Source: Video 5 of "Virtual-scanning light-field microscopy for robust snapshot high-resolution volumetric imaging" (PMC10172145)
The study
The authors develop VsLFM, in which a neural network trained on scanning light-field data processes single-snapshot light-field images before 3D reconstruction. They compare it with ordinary light-field microscopy (LFM) and physically scanned light-field microscopy (sLFM, nine camera frames per scan).

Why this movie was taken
It tests imaging inside a living animal whose tissue moves. Wild-type C57BL6/J male mice, 7–8 weeks old, were injected with a Ly6G/Ly6C antibody (PE-Cyanine7, neutrophils) and AF647-WGA (vessels), anaesthetised, and the liver exposed on a coverslip; 63×/1.4 NA oil objective. No colour key is printed; yellow appears to be neutrophils and magenta vessels. The movie opens with three 3D views side by side (LFM, VsLFM, sLFM; scale bars 30 µm; a small box surrounds one yellow cell) and ends with two closer views (LFM, VsLFM; scale bars 10 µm). Clock in seconds; the closer view is marked play speed ×15. An on-screen note attributes the continuous vibrations to the mouse's respiration.

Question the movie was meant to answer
How do neutrophils behave over several minutes in the moving liver, and what detail does each method show?

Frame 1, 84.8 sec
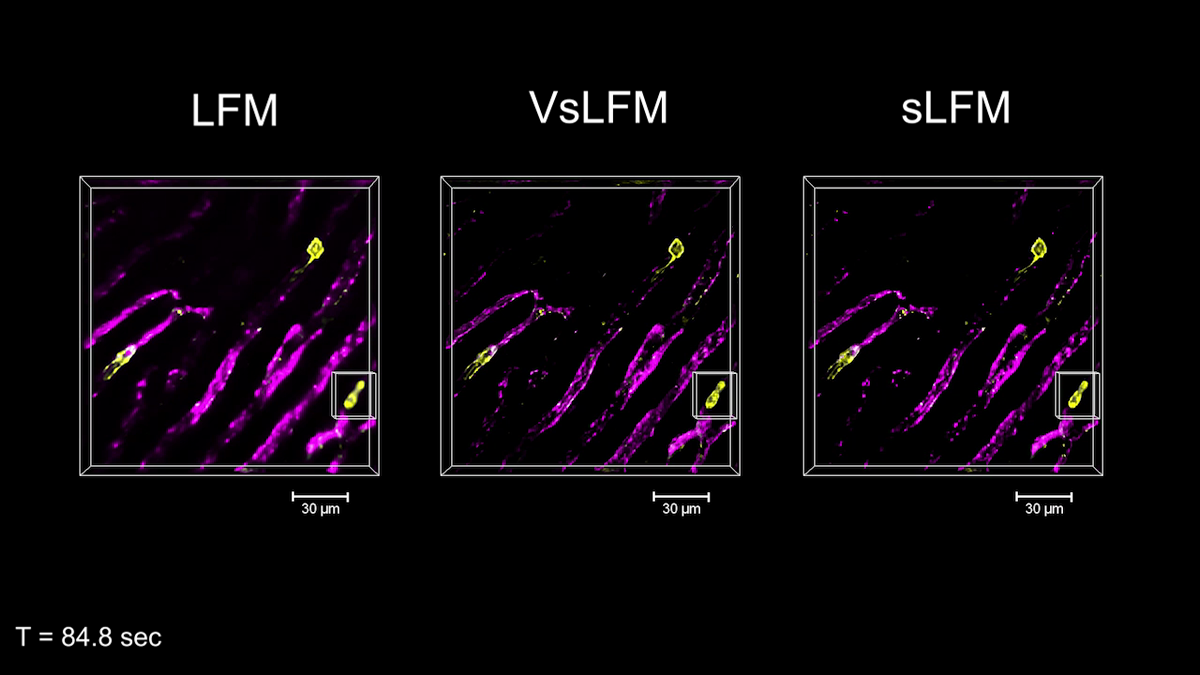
The liver's sinusoids carry blood between plates of hepatocytes, and neutrophils patrol them by adhering to the endothelium and crawling. WGA binds sugars on the endothelial surface, so it outlines roughly parallel sinusoids, most under 10 µm wide; the dark bands between them are probably unlabelled hepatocyte plates. The Ly6G/Ly6C antibody marks a surface antigen, which explains the bright rim and dim interior of the upper cell. It can also bind some monocytes, so neutrophil identity rests on the authors' labelling.

Three labelled cells stand out, each in a different shape. The upper one has a compact, angular body and a thin tail about 15 µm long, pointing along the line of a faint sinusoid. The boxed cell is stretched to about 17 µm with a narrowed middle, as if squeezed by the vessel or extending itself. The third lies in line with a vessel and splits into strands at one end. Such shapes suggest adherent, polarised cells, and the thin processes could be retraction fibres or membrane tethers, but one frame cannot show which end leads or whether any cell is moving.

The coming minutes test whether these cells crawl, reshape or stay anchored. Breathing shifts the whole liver, so true migration must appear as displacement relative to the vessels.

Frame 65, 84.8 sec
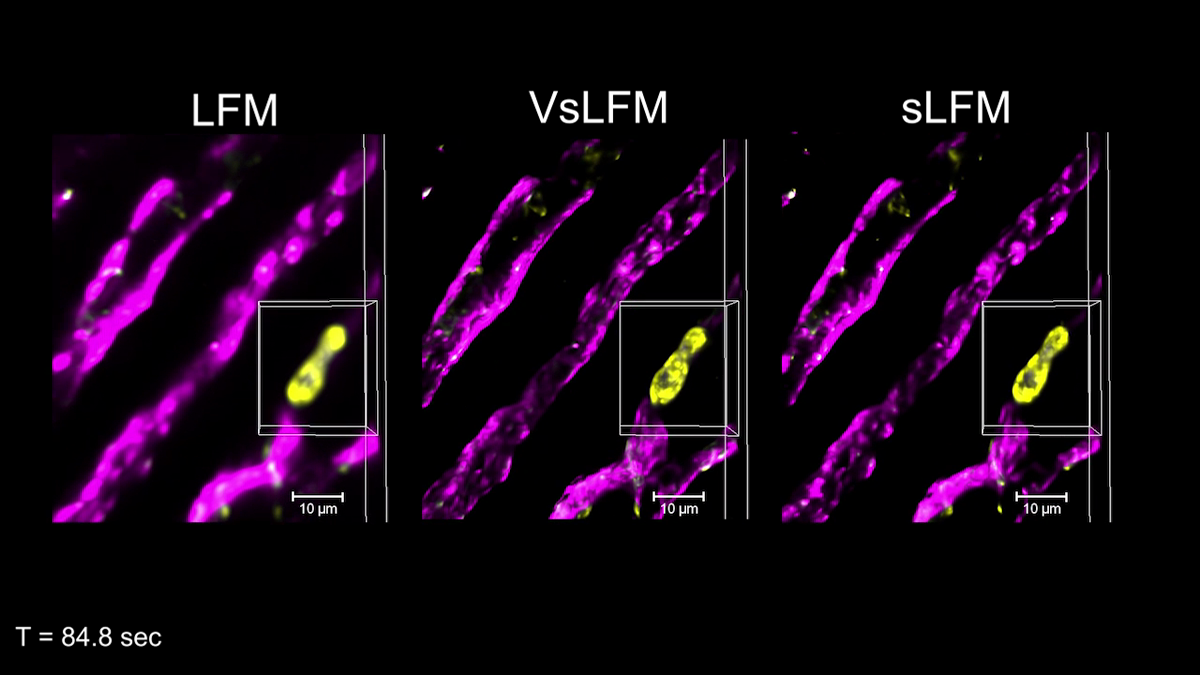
No biological time passes here: the clock stays at 84.8 s while the view closes in on the boxed neutrophil, so its larger appearance is not growth or spreading, and nothing yet shows that it is crawling.

The neutrophil is elongated along the local sinusoid direction, about 17 µm long, with a body about 6 µm wide and a slimmer, knobbed end. Its broad end meets a WGA-labelled vessel branch, and faint WGA signal continues beyond the slim end, so it probably occupies a weakly labelled sinusoid whose narrow lumen moulds it. Active polarisation could give the same shape. Dim patches inside the body fit a surface antibody missing the cytoplasm and nucleus, but they do not reveal nuclear lobes.

The endothelium beside it is mottled. The gaps are too large to be single fenestrae, which are about 0.1 µm in other work, so they probably reflect patchy WGA binding or limited reconstruction.

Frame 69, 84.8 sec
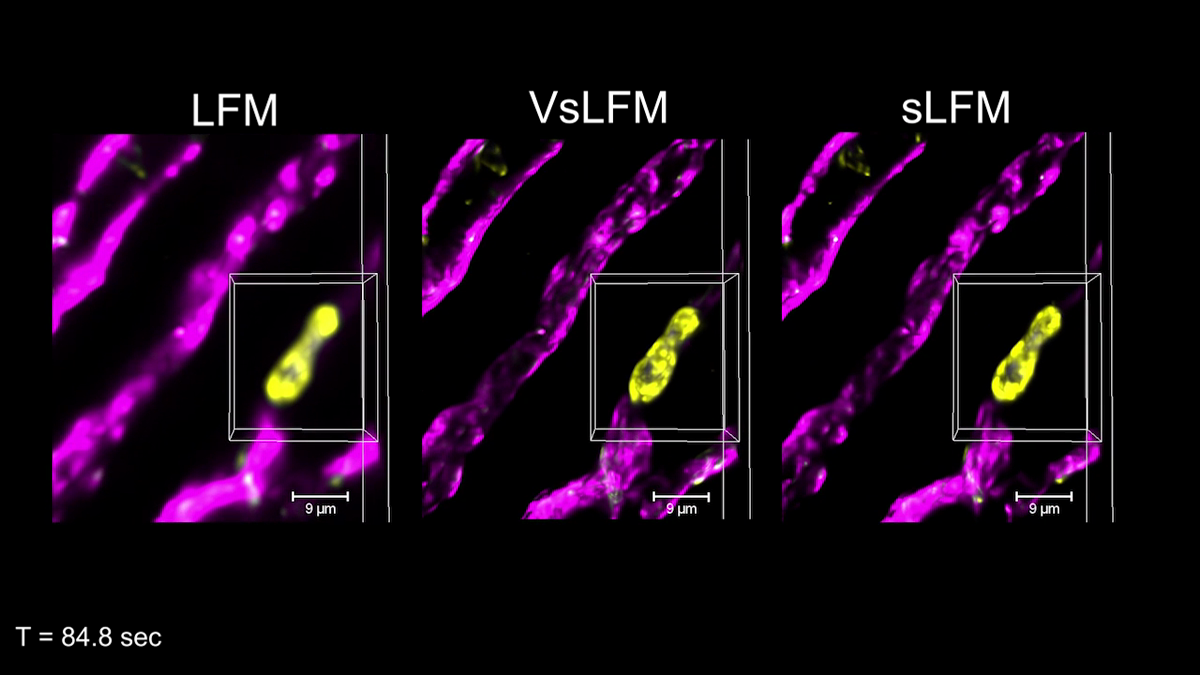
The neutrophil and the sinusoids around it are still held at 84.8 s while the view closes in further, so this interval says nothing about crawling, reshaping or blood flow. The cell's length scales with the bar, at about 17–18 µm, and its broad end still meets the same vessel branch.

Weak Ly6G/Ly6C signal also sits as small specks where that branch joins its neighbour, with some overlapping the WGA-labelled wall. They are much smaller than a whole neutrophil. They could be membrane fragments shed by passing neutrophils or antibody captured by Kupffer cells, the liver's resident macrophages, through their Fc receptors. Ly6C on the endothelium itself is another possibility, since some mouse endothelial cells carry it in other work. A single moment cannot separate these options, but specks that stay fixed to the wall would argue against circulating cells.

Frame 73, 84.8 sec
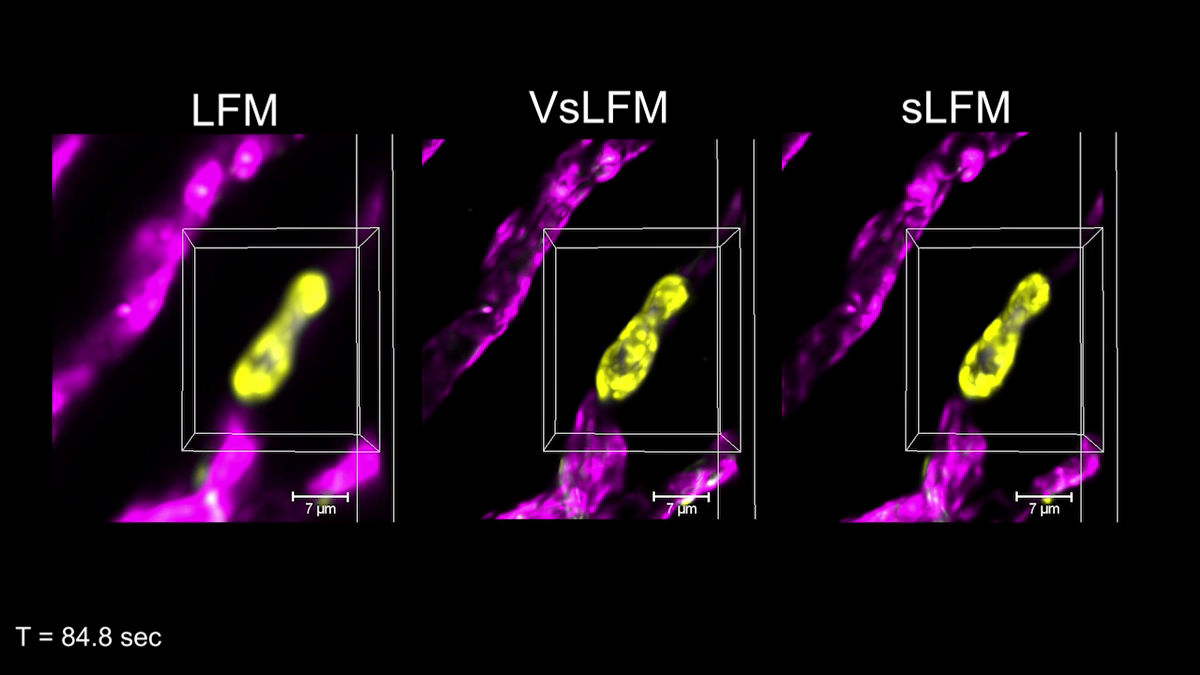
The neutrophil and its sinusoid are still held at 84.8 s, so its larger appearance comes only from the closer view, and crawling and reshaping remain untested. Allowing for the rounded scale bar, its length remains about 18 µm.

All three methods show a dim region inside the broad end and a paler waist leading to the bright slim end, so this broad pattern is probably a real feature of the cell. Because the antibody labels the surface, the dim region probably marks the interior of the thicker cell body, which may hold most of the nucleus. The waist may be paler because it presents less labelled membrane, or because Ly6G/Ly6C is unevenly distributed. The finer patches differ between methods and are less secure as membrane structure. None of this reveals which end leads; that needs displacement along the vessel wall once time resumes.

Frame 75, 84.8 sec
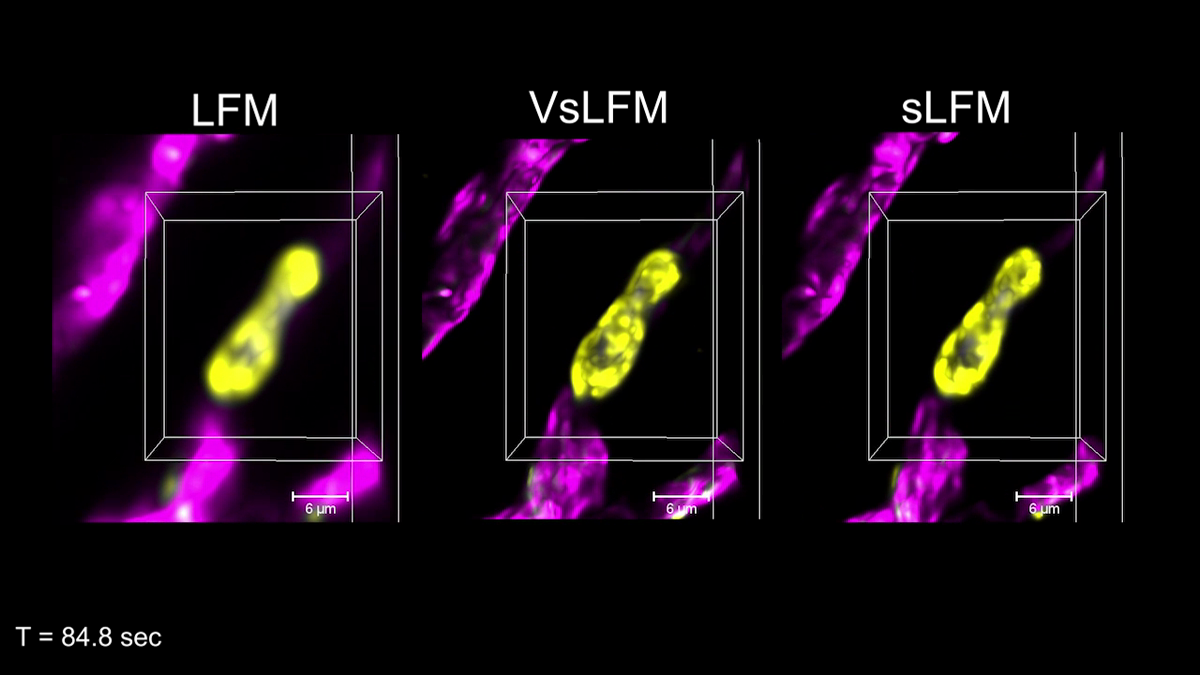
The neutrophil and its sinusoid are still held at 84.8 s, so the closer view again adds no evidence for crawling, reshaping or flow. The cell measures about 18–19 µm, in line with the earlier estimates once the rounded bar is allowed for.

This view does weaken the idea that the vessel squeezes the cell's waist. WGA signal tapers off near the broad end and returns only faintly beyond the slim end, with almost none along the cell's flanks, so no wall can be seen pressing on the waist, which is roughly 3–4 µm wide. The endothelium there may bind little WGA, or the stain may not have reached the wall past the lodged cell. The neutrophil could equally be narrowing itself by actomyosin contraction. A waist that stays fixed to the vessel as the cell advances would favour an outside constriction; one that travels with the cell would favour self-shaping.

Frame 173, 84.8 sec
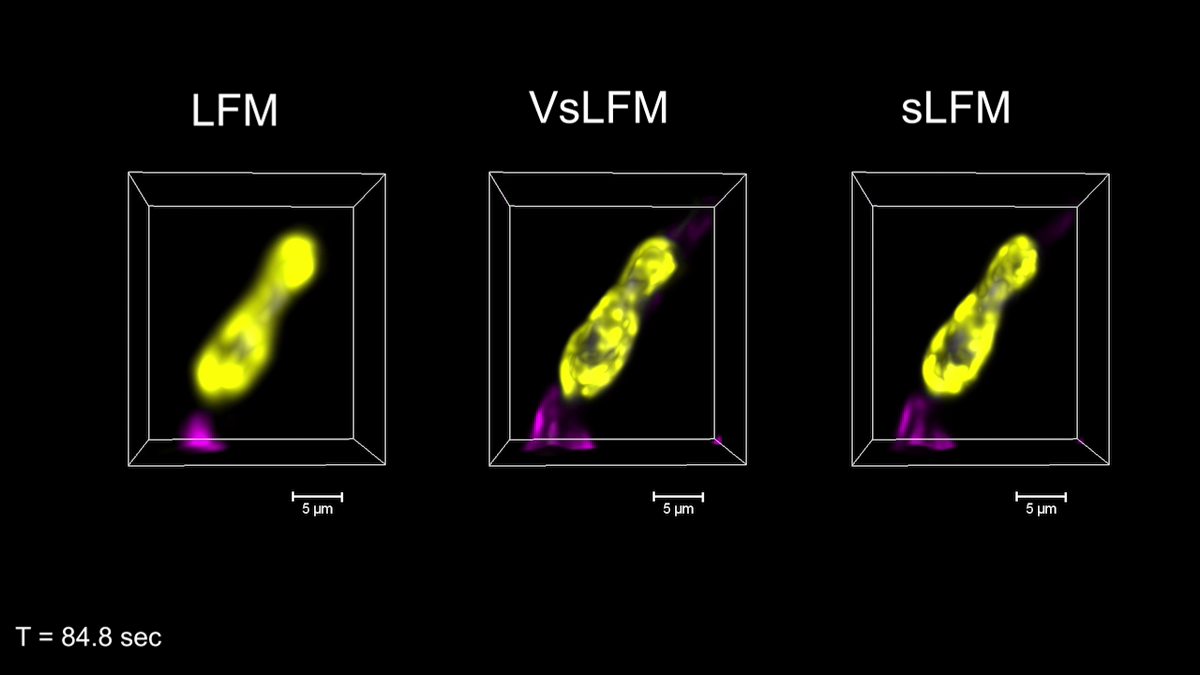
The neutrophil is still held at 84.8 s, so this turn of the view shows its form, not any movement; the neighbouring sinusoids drop out because the volume is cropped to the box. The waist and dim interior persist as the cell is tilted, which supports a real narrowing and a surface-labelled shell around a less accessible interior. The tilt is modest, so it does not show whether the cell is round or flattened in cross-section.

The pale waist and parts of the dim body look like a mix of both labels, and a trace of WGA lies beside the waist. I therefore overstated the lack of WGA around the cell, and constriction by a thin vessel wall remains possible. The overlap could be endothelium above or below the neutrophil, or WGA bound to the neutrophil's own glycoproteins, as it does on leukocytes in other work. WGA that stays behind as the cell moves would indicate vessel wall; WGA that travels with it would indicate the cell surface.

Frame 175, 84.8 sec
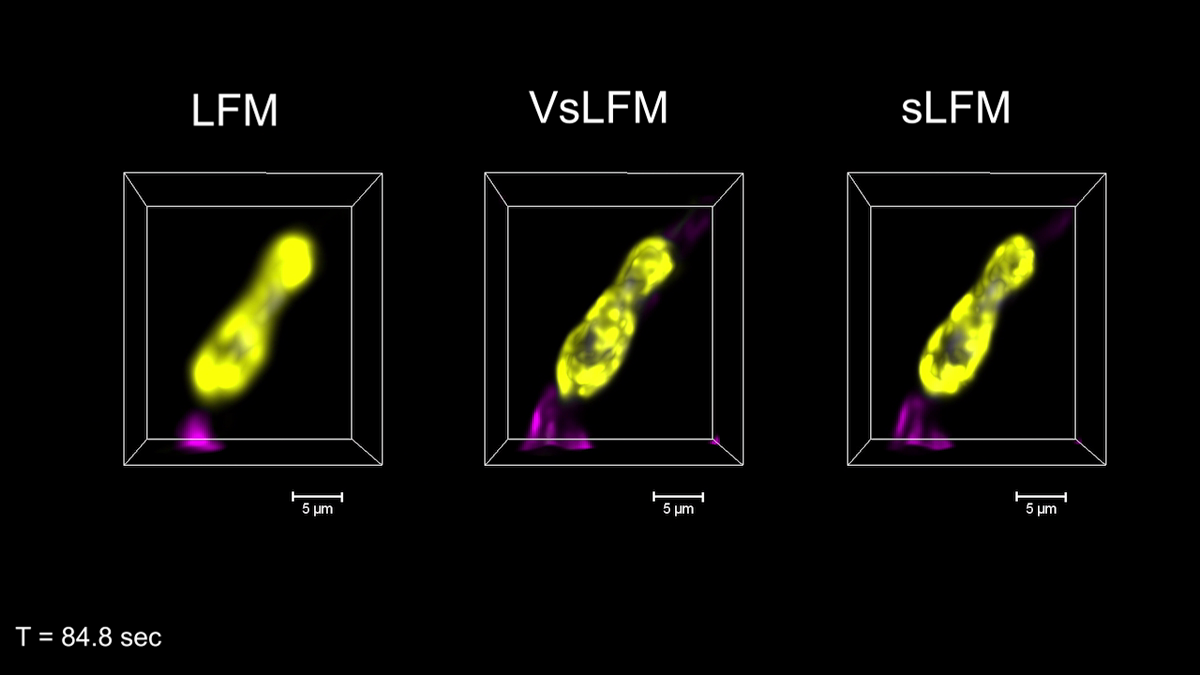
The neutrophil is still held at 84.8 s. The view has only turned by a small angle, so the slight shift of the cell within its box is not crawling, and its shape and length of about 18–19 µm are unchanged.

The WGA-labelled vessel beside the broad end splits into two or three strands that spread away from the cell, with a dim space between them. These are probably opposite walls of a sinusoid seen partly side-on, which would place the broad end at or just inside the mouth of a wider segment. Faint WGA also continues beyond the slim end in both VsLFM and sLFM, though LFM does not resolve it, so the cell probably bridges two stretches of the same vessel. That fits a neutrophil lodged in or crawling along the lumen, but does not exclude one lying just outside the endothelium. The turn is too small to settle whether the waist's mixed signal is vessel wall or WGA on the cell.

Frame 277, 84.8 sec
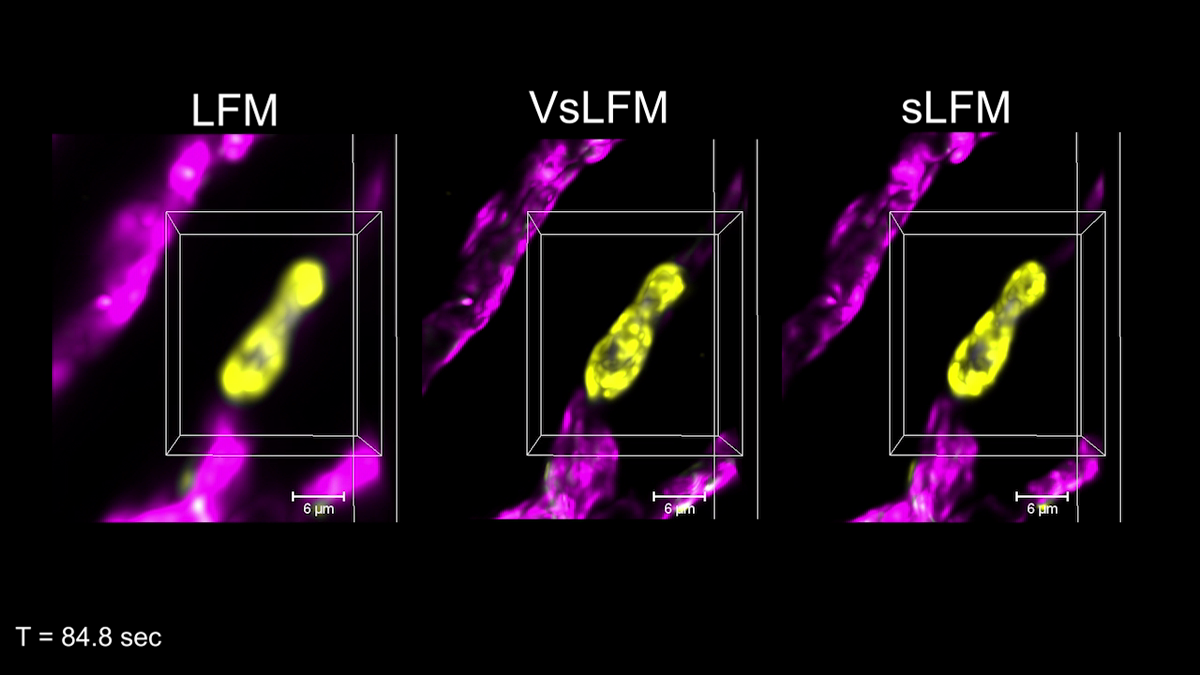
The neutrophil is still held at 84.8 s: the view turned further, swung back and then widened, so its changing outline is not reshaping, and its length remains about 18 µm.

The larger turn helps with the waist's mixed signal. A small WGA-labelled patch emerged along one flank beside the waist, then slipped back behind the cell as the view returned. At least some of that WGA therefore lies at a different depth from the neutrophil's labelled surface, which favours a strip of endothelium over WGA bound to the cell itself, though some of both is possible. The waist also looked less narrow from this angle, so the cell may be flattened there rather than pinched evenly all round; poorer depth resolution could exaggerate this.

With the surroundings back, the broad end again lines up with a WGA-rich sinusoid up to about 8 µm wide, which supports an intravascular cell. Contact with a wall still does not show that the wall is squeezing it.

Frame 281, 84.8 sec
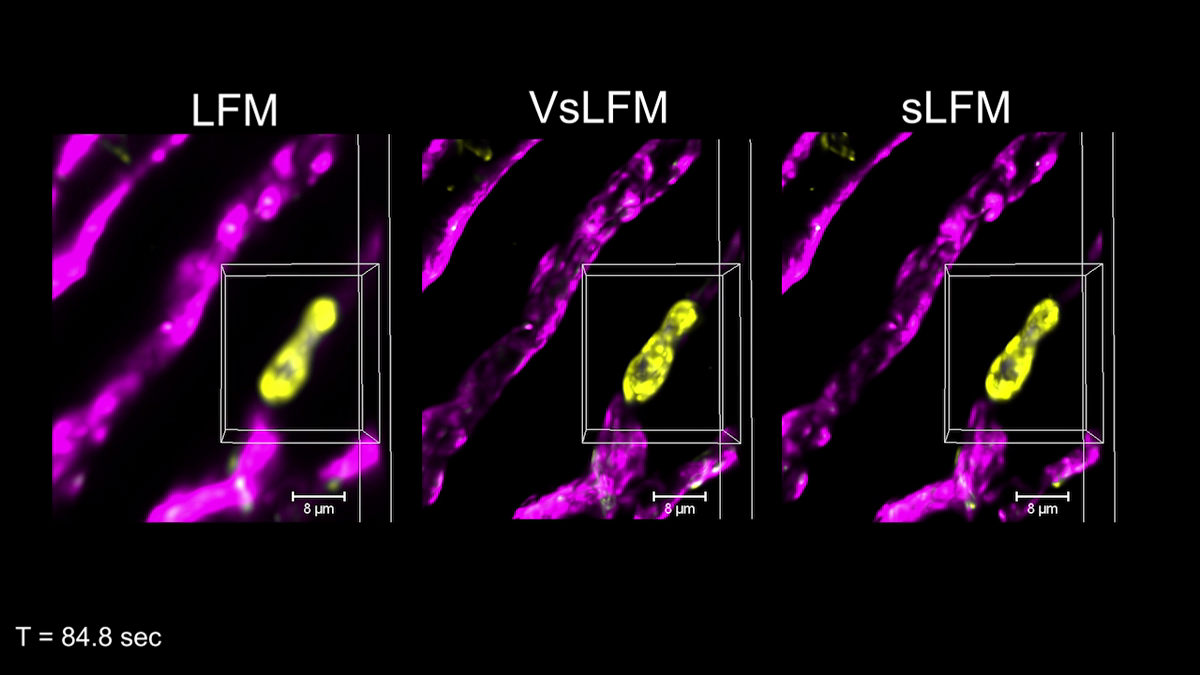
The neutrophil is still held at 84.8 s, and its length remains about 18 µm, so its smaller appearance comes only from the widening view, not from rounding or retraction.

The surrounding tissue helps place the cell. Two WGA-labelled sinusoids now run beside it, and the neutrophil lies nearly parallel to them. Centre to centre, the cell and the two vessels are each roughly 17–18 µm apart in this projection. The neutrophil therefore sits where the next sinusoid would be expected, which adds support for an intravascular cell. The unlabelled gaps, about 10–12 µm wide, are probably single hepatocyte plates.

The nearer sinusoid also has a stretch of weak WGA with no labelled neutrophil in it. Faint wall signal therefore does not require a lodged cell blocking the stain, which weakens that earlier suggestion. Patchy endothelial binding, or a vessel dipping partly out of the imaged depth, could explain both stretches.

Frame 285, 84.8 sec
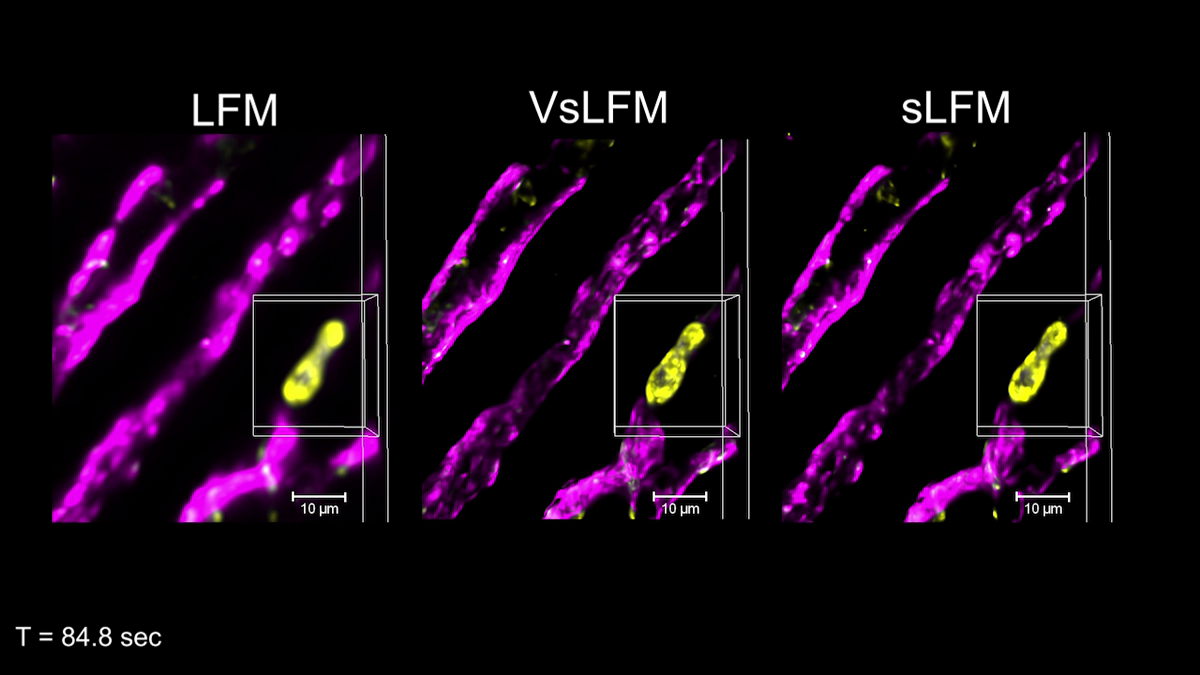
The neutrophil is still held at 84.8 s, about 17–18 µm long, so the widening view again adds no evidence for crawling or reshaping.

The wider tissue does change one reading. The farther vessel now has a second WGA-labelled strand beside it, roughly 7–10 µm away and drawing closer toward one end. These strands could be opposite walls of one broad sinusoid or two sinusoids that converge. I therefore relied too firmly on regular vessel spacing to place the neutrophil inside a sinusoid; its alignment with WGA signal at both ends is the stronger evidence.

Weak, stringy Ly6G/Ly6C signal lies between the strands and along their edges. If the space is lumen, this could be labelled membrane remnants or antibody held by Kupffer cells, which sit within sinusoids in other work; if it is tissue, the signal would lie outside the blood space. Its scattered form lacks the continuous outline of the boxed neutrophil, so I would not count it as another whole cell.

